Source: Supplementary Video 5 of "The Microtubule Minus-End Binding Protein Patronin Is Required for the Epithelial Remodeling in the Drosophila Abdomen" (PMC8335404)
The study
The authors image the abdominal epidermis of living Drosophila pupae, where small diploid histoblasts replace the polyploid larval epidermal cells. They study the microtubule minus-end binding protein Patronin, microtubule organisation and cell migration in this tissue.

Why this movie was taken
It is part of the cell tracking in abdominal segment A3 during the migration phase (24–29 h after puparium formation). Nuclei are labelled with Histone-mRFP (red). Dots mark nuclei tracked in IMARIS and the white lines are their paths. The caption does not define dot colours or genotype. Elsewhere the paper uses green for leading cells (at the edge of the histoblast sheet) and magenta for non-leading cells in wild type, the probable meaning here; but one figure panel uses magenta for patronin mutant cells, so this is not certain. Single panel; printed clock 0 to 58 min, about 2 min per frame. Scale bar 20 µm.

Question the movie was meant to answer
How do individual histoblasts move over about an hour, and how do the paths of differently marked cells compare?

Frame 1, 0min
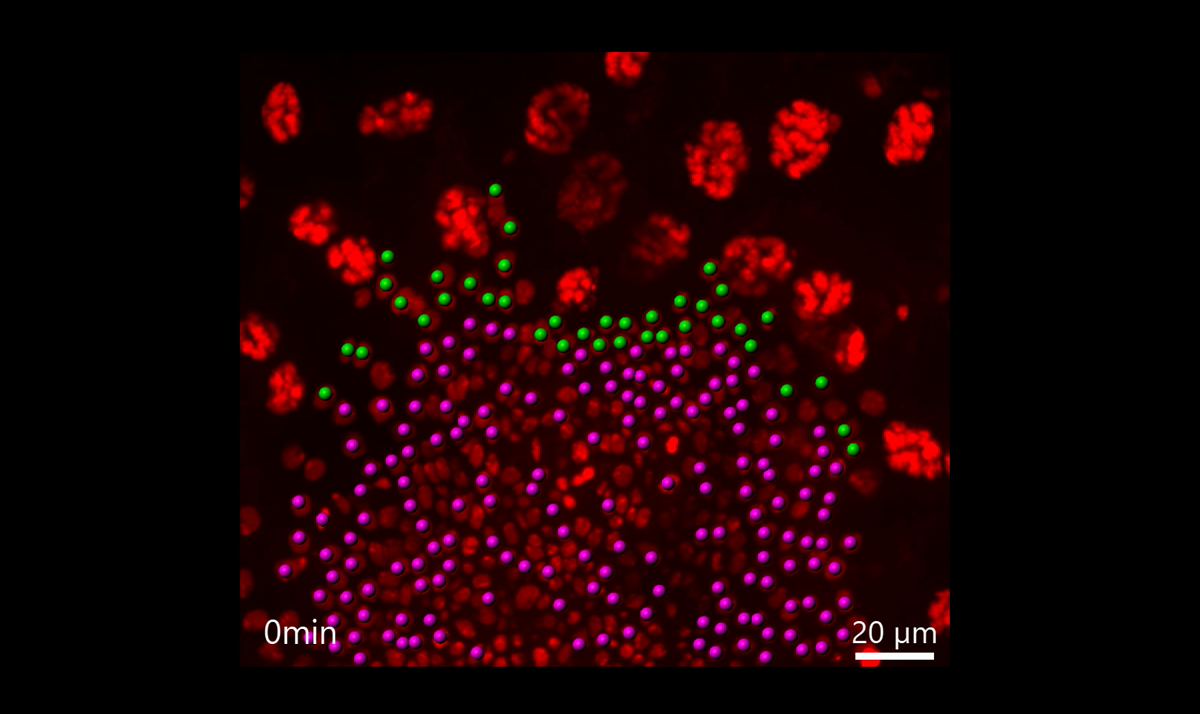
The abdominal epidermis is replacing its larval cells with adult ones. Histoblasts, small diploid cells set aside in nests, divide and spread as a sheet, while the polyploid larval epidermal cells ahead of them are extruded basally, die and are engulfed by haemocytes. From other work, leading histoblasts crawl with actin-rich protrusions and intercalate between larval cells, and cells behind them follow while staying joined by junctions. Microtubules, whose minus ends Patronin binds, could help polarise this movement, but Histone-mRFP shows only the nuclei, so cell outlines and the cytoskeleton must be inferred.

At the start, replacement is well under way but incomplete. Larval nuclei, roughly 10–18 µm long with clumped chromatin, still occupy the territory ahead of the sheet, whereas histoblast nuclei are about 5 µm across and crowded in its interior. The front is uneven: short files of histoblasts reach in between larval nuclei, suggesting they are already invading. A few faint larval nuclei may be sinking or simply out of focus. One tracked set sits along this front and the other behind it, fitting leading and following cells, though genotype remains possible. No paths exist yet; the tracks will test whether both sets share speed and direction.

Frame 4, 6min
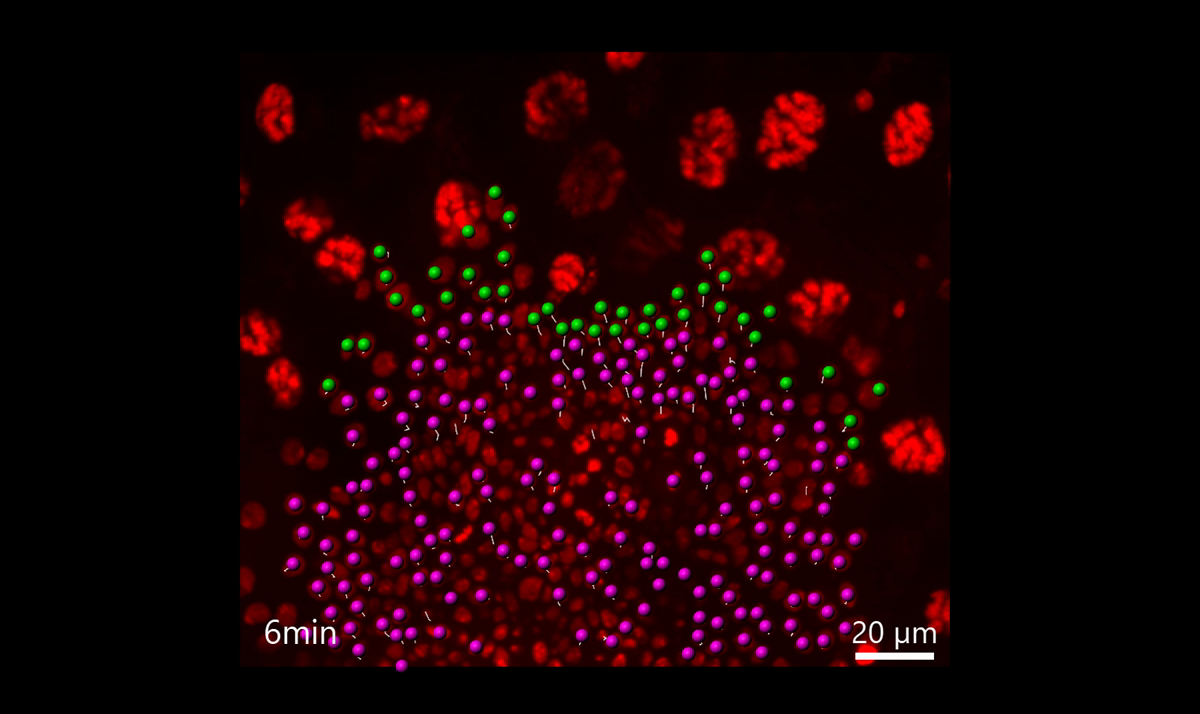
The histoblast sheet is advancing collectively, fastest toward the middle of its front. There, nuclei of both marked sets travel about 2.5–4 µm in 6 min along nearly parallel paths, roughly 0.5 µm/min, whereas central cells more than 50 µm behind advance at about 0.3 µm/min and most flank cells also move less. Position in the sheet therefore seems to matter as much as marking so far, fitting followers that stay coupled to leaders or crawl themselves. One invading file differs: its tip hardly advances while the cell behind moves up about 3 µm, closing their gap from 10 to 7 µm. Several larval nuclei ahead shift forward by about 1–3 µm while others barely move, so the sheet may be pushing them, or larval cells may be pulling or crawling; in other work they migrate with protrusions of their own (PMC3314956).

Some larval cells may be starting to leave. A dense nucleus beside the flank front dims abruptly at 4 min, but a compact, bright body lies about 3 µm away by 6 min, so the nucleus has probably shifted or begun to condense rather than gone. Another nucleus ahead of the front fades progressively; basal extrusion or loss of focus could explain that. Bright, bar-like chromatin inside the sheet suggests metaphase histoblasts. Newly added leading-edge markers reflect tracking starting, not births.

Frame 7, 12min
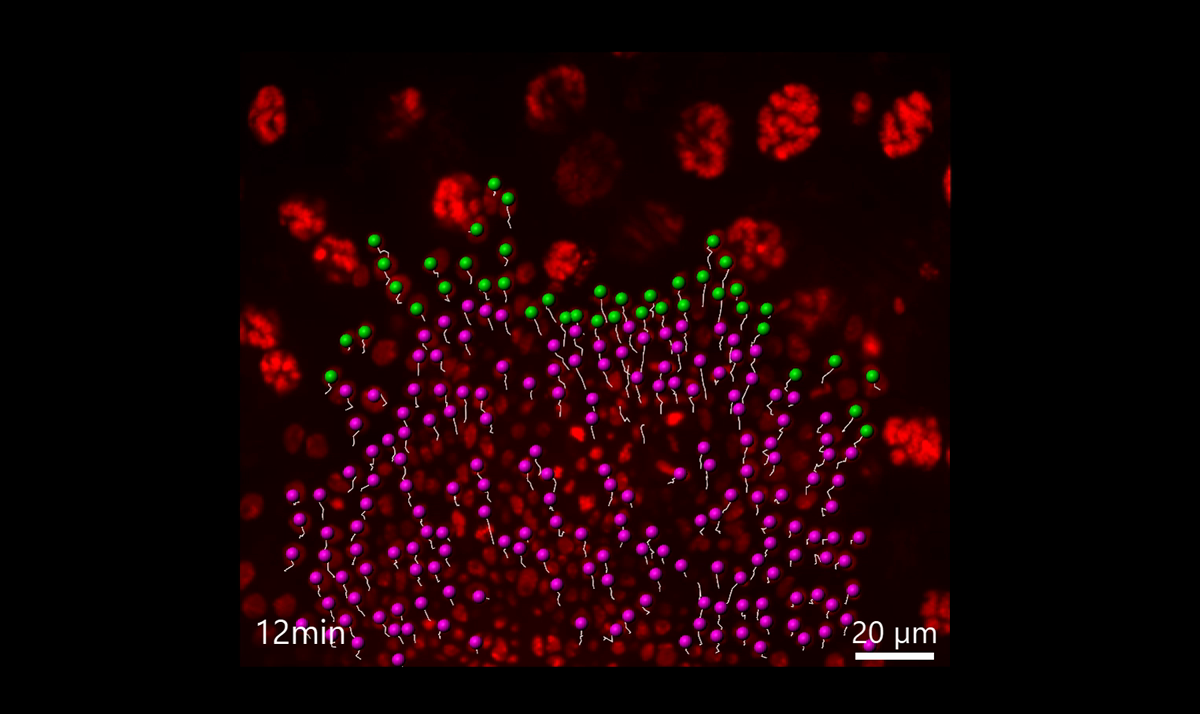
Deeper histoblasts have sped up, so the advance is more even through the sheet. Central cells more than 50 µm behind the front quicken from about 0.3 to 0.45–0.5 µm/min, and the earlier contrast with mid-front cells weakens. Mid-front nuclei of both marked sets gain about 2–4.5 µm in 6 min, with no obvious lag in the rows just behind. Such matched motion fits cells joined by junctions, but cannot distinguish followers being pulled from followers crawling. Toward one flank, paths slant outward, so the sheet fans out as it expands.

Larval nuclei ahead of the mid-front shift about 2–3 µm the same way, even far from the nearest histoblast, while some at the side move outward; uniform drift would not explain this. Mechanical coupling or active larval movement could.

Two larval cells beside the flank front may be on their way out. The dense body there has become compact, about 5 µm across and still bright, fitting chromatin condensing in a dying cell, and a larger nucleus next to it dims and loses its compact form. Another nucleus, roughly 30 µm beyond the nearest tracked histoblast, shows only a small remnant by 12 min. That need not mean extrusion, since a nucleus tilting or sinking out of the imaged plane would look the same.

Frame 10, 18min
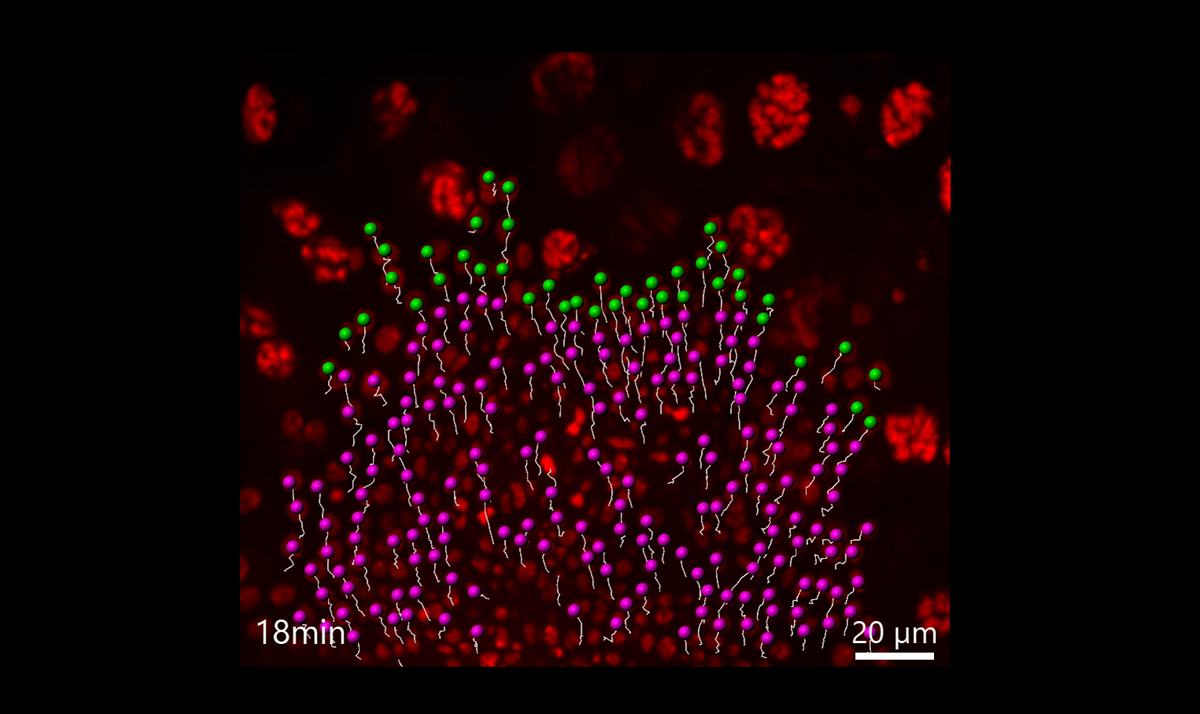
The histoblasts keep advancing as a coherent sheet. Along the mid-front, most nuclei of both marked sets gain about 2–4 µm in 6 min, and cells on the flanks continue to fan outward. The rows behind keep pace, so the sheet moves forward without the two sets separating. Speed still varies locally: in a file reaching between larval nuclei, one probable leader advances about 6 µm, roughly twice as far as the cell ahead, and closes its gap. It may be following a path already opened between larval cells, or being pulled through its contact with that cell.

Larval nuclei ahead also keep shifting forward by about 2–3.5 µm, so the two tissues probably remain mechanically coupled. Beside the flank front, the compact body dims sharply at 14 min and is then lost, and the clumped nucleus next to it fades further; shrinkage followed by loss makes extrusion the likelier reading for the first. The distant larval nucleus that had dwindled to a remnant is a broader, clumped nucleus again, so it probably tilted or shifted focus and gives no evidence of extrusion without histoblast contact.

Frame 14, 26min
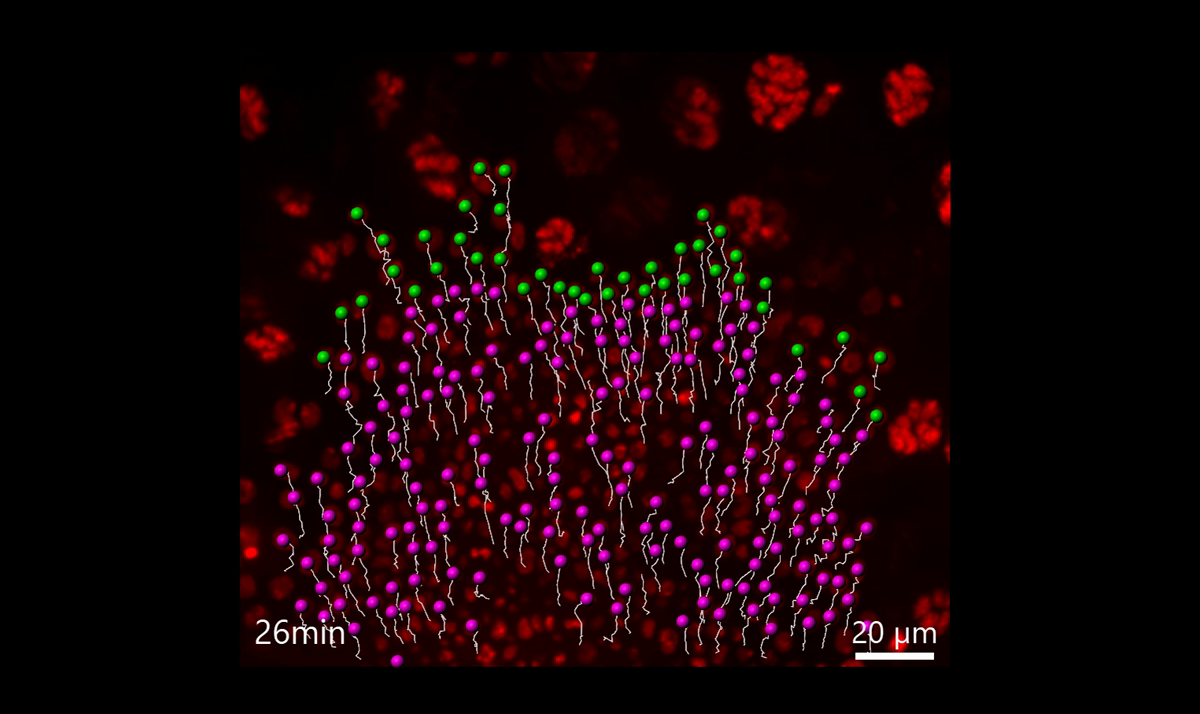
The sheet keeps advancing at about its earlier pace. Over 8 min, most mid-front nuclei of both marked sets gain roughly 2.5–5 µm, and many deep ones 3–4 µm, so the rows still move together. The front is loosening in one place, though: in an outward-slanting file at the side, the foremost probable leader advances about 5 µm while the two behind it gain about 2.5 and 2 µm, widening the first gap from about 6.5 to 9.5 µm. That cell is probably crawling between larval cells, with contacts behind it stretching or rearranging; pulling by its larval neighbours could also contribute.

Larval nuclei well ahead shift forward by about 4–5 µm, again suggesting that the two tissues move together. Near the invading files, one larval nucleus changes from a rounded mass to separated, elongated chromatin clumps, and another, beside the side file, shrinks and dims. Squeezing or early extrusion could explain both, but tilting or leaving focus remains possible. The clumped nucleus at the opposite flank is almost gone, having dimmed far more than its neighbours, which strengthens the case for its extrusion.

The sheet is also still growing: deep among the histoblasts, a bar of chromatin resolves into two masses about 4 µm apart by 26 min, probably anaphase.

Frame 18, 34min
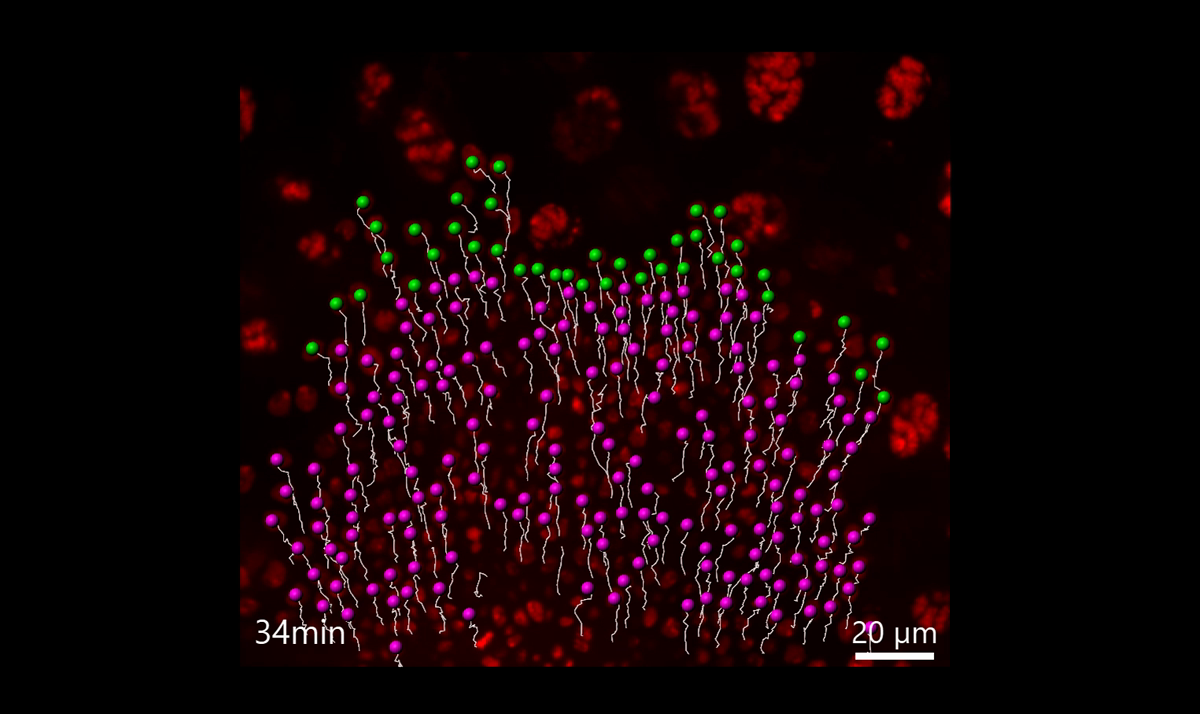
The sheet still advances together but has slowed at its front. Most mid-front nuclei gain about 2.5–4 µm in 8 min, roughly 0.4 µm/min against 0.5 before, and deeper cells match them; the foremost cells invading the larval tissue add only about 1.5–2.5 µm. In the outward-slanting side file, the leader turns inward and the next cell catches up, narrowing their gap from about 9.5 to 7 µm. The loosening was therefore temporary, probably cells advancing unevenly rather than detaching. Elsewhere on the front, a second-row leader draws level with its predecessor, mostly in one burst, beside a larval nucleus that barely shifts; it may be squeezing past.

Many larval nuclei ahead still move forward about 2–3 µm. Two compact bodies among them, one brightening to about 6 µm across, move forward faster and reach the edge of the imaged area by 34 min. They could be debris carried by a haemocyte or a condensed larval nucleus; their loss from view says nothing about their fate.

Deep in the sheet, a bar of chromatin turns and becomes two unequal masses about 3.5 µm apart by 34 min, probably another histoblast in anaphase seen obliquely, so growth continues alongside migration.

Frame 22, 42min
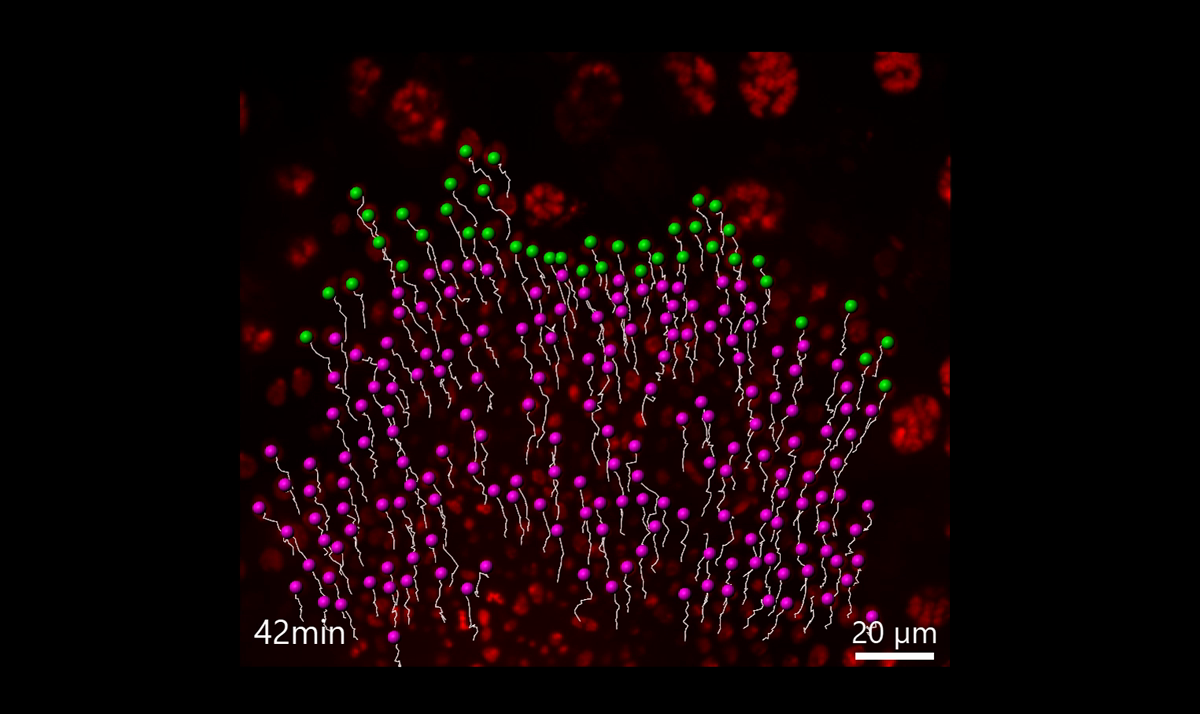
One side of the sheet is speeding up while the middle of the front stays slow. Behind the side files and in the recess between files, most probable leaders gain about 4–6 µm in 8 min, while the foremost pair gains about 3 µm, so that part of the front is evening out. Across the rest of the mid-front, leaders add only about 2–4 µm and the opposite tip about 3 µm, no less than its neighbours; deep followers add 3–4.5 µm. Cells behind one set of tips may be using space already opened, but a slower tip is not the rule everywhere. In the outward-slanting side file, rear cells move faster than the first, closing both gaps by 0.5–1 µm.

The larval nucleus in the recess shifts about 5 µm, matching the histoblasts just behind it, which fits pushing, shared traction or its own crawling. The large larval nucleus beside one flank barely moves as probable leaders pass it, so movement is local rather than whole-field drift.

Near the files, the larval nucleus that had separated into clumps is compact and rounded again, so it had probably tilted or shifted focus. The shrunken larval nucleus beside the side file has instead broken into two or three chromatin clumps, more consistent with a dying cell, though not proof of it.

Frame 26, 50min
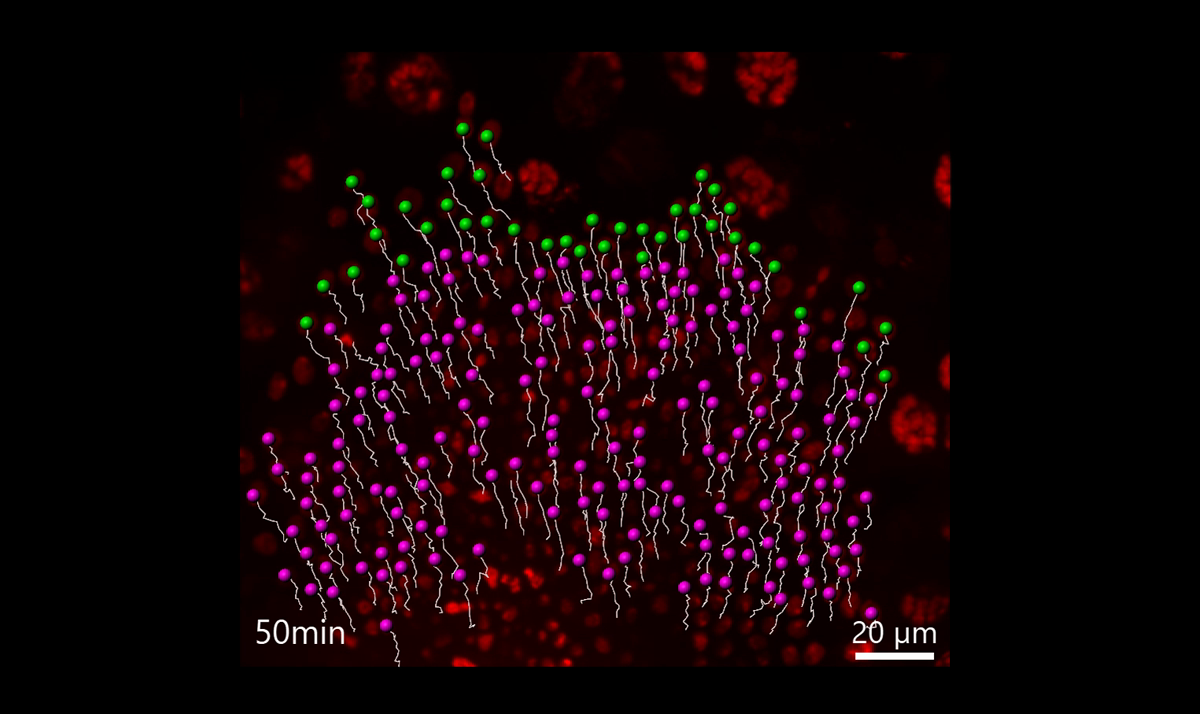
The front half of the sheet surges. Mid-front cells of both marked sets gain about 4–5.5 µm in 8 min, rising from about 0.4 to nearly 0.6 µm/min, and the invading tips join in: the foremost pair gains about 5.5 µm, mostly in the last 4 min, and the tip of the opposite file about 6 µm. Larval contacts may be yielding, or cells pulling harder. Cells deepest in the centre do not speed up and stay near 0.4 µm/min, so the sheet is probably stretching from back to front for now. Many leaders toward one side gain only 2–3.5 µm. Position again explains more than marking.

The larval nucleus in the recess moves about 6 µm, mainly as the neighbouring pair speeds up, and another beyond the tips moves about 7 µm more steadily. The flank nucleus stays put. Local coupling fits, though active larval movement remains possible. Beside the side file, the clumped, shrunken larval nucleus fades almost to background by 46–50 min, so that cell has probably left the epithelium or sunk below the imaged plane.

An unmarked, elongated, histoblast-sized nucleus pulls ahead of the pair, so marked cells may not include every true leader. One mid-front marker vanishes, leaving its path, more likely lost tracking than cell death.

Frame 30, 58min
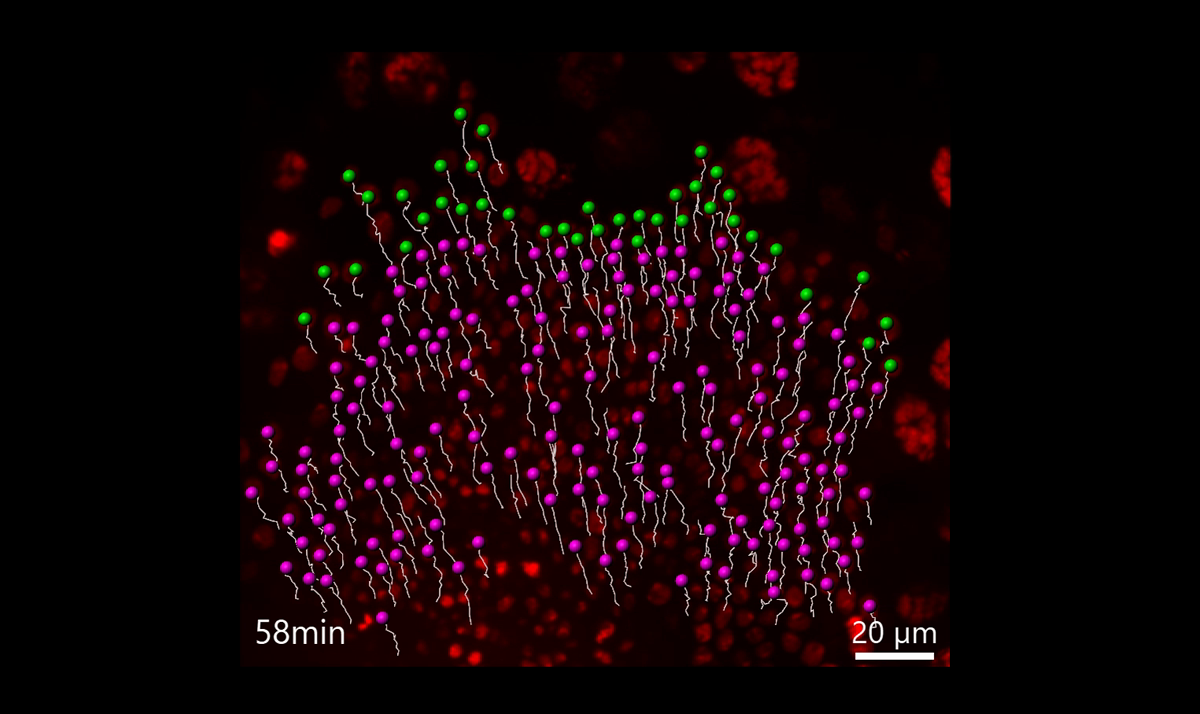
The front's surge eases while the rear keeps going. Most mid-front nuclei and the rows just behind gain about 3–5 µm in 8 min, roughly 0.5 µm/min, deep central followers about 3–4 µm, and many flank cells only 1–3 µm. Across the hour, probable leaders and their nearby followers differ in net travel by under 1 µm on median and in heading by a few degrees, so position in the sheet explains more than marking. That fits junction-coupled collective migration but does not settle what the marking means.

The two invading tips now differ. The foremost pair drops to about 4 and 1.5 µm, ending its burst, while the opposite tip gains about 6 µm. Neighbouring larval nuclei vary likewise, moving about 3 µm in the recess beside the pair and 4.5 µm beside the faster tip, again suggesting local mechanical coupling.

Beside the side file, close to where a shrunken larval nucleus had faded, a body re-emerges at 52 min and becomes compact, about 5–6 µm across, and intensely labelled by 58 min. It may be that cell's condensed, dying nucleus or a haemocyte carrying debris. Near the rear, condensed chromatin splits into two masses about 3.5 µm apart by 52 min and stays split, so histoblasts are still dividing. One side-file marker disappears, probably through lost tracking.

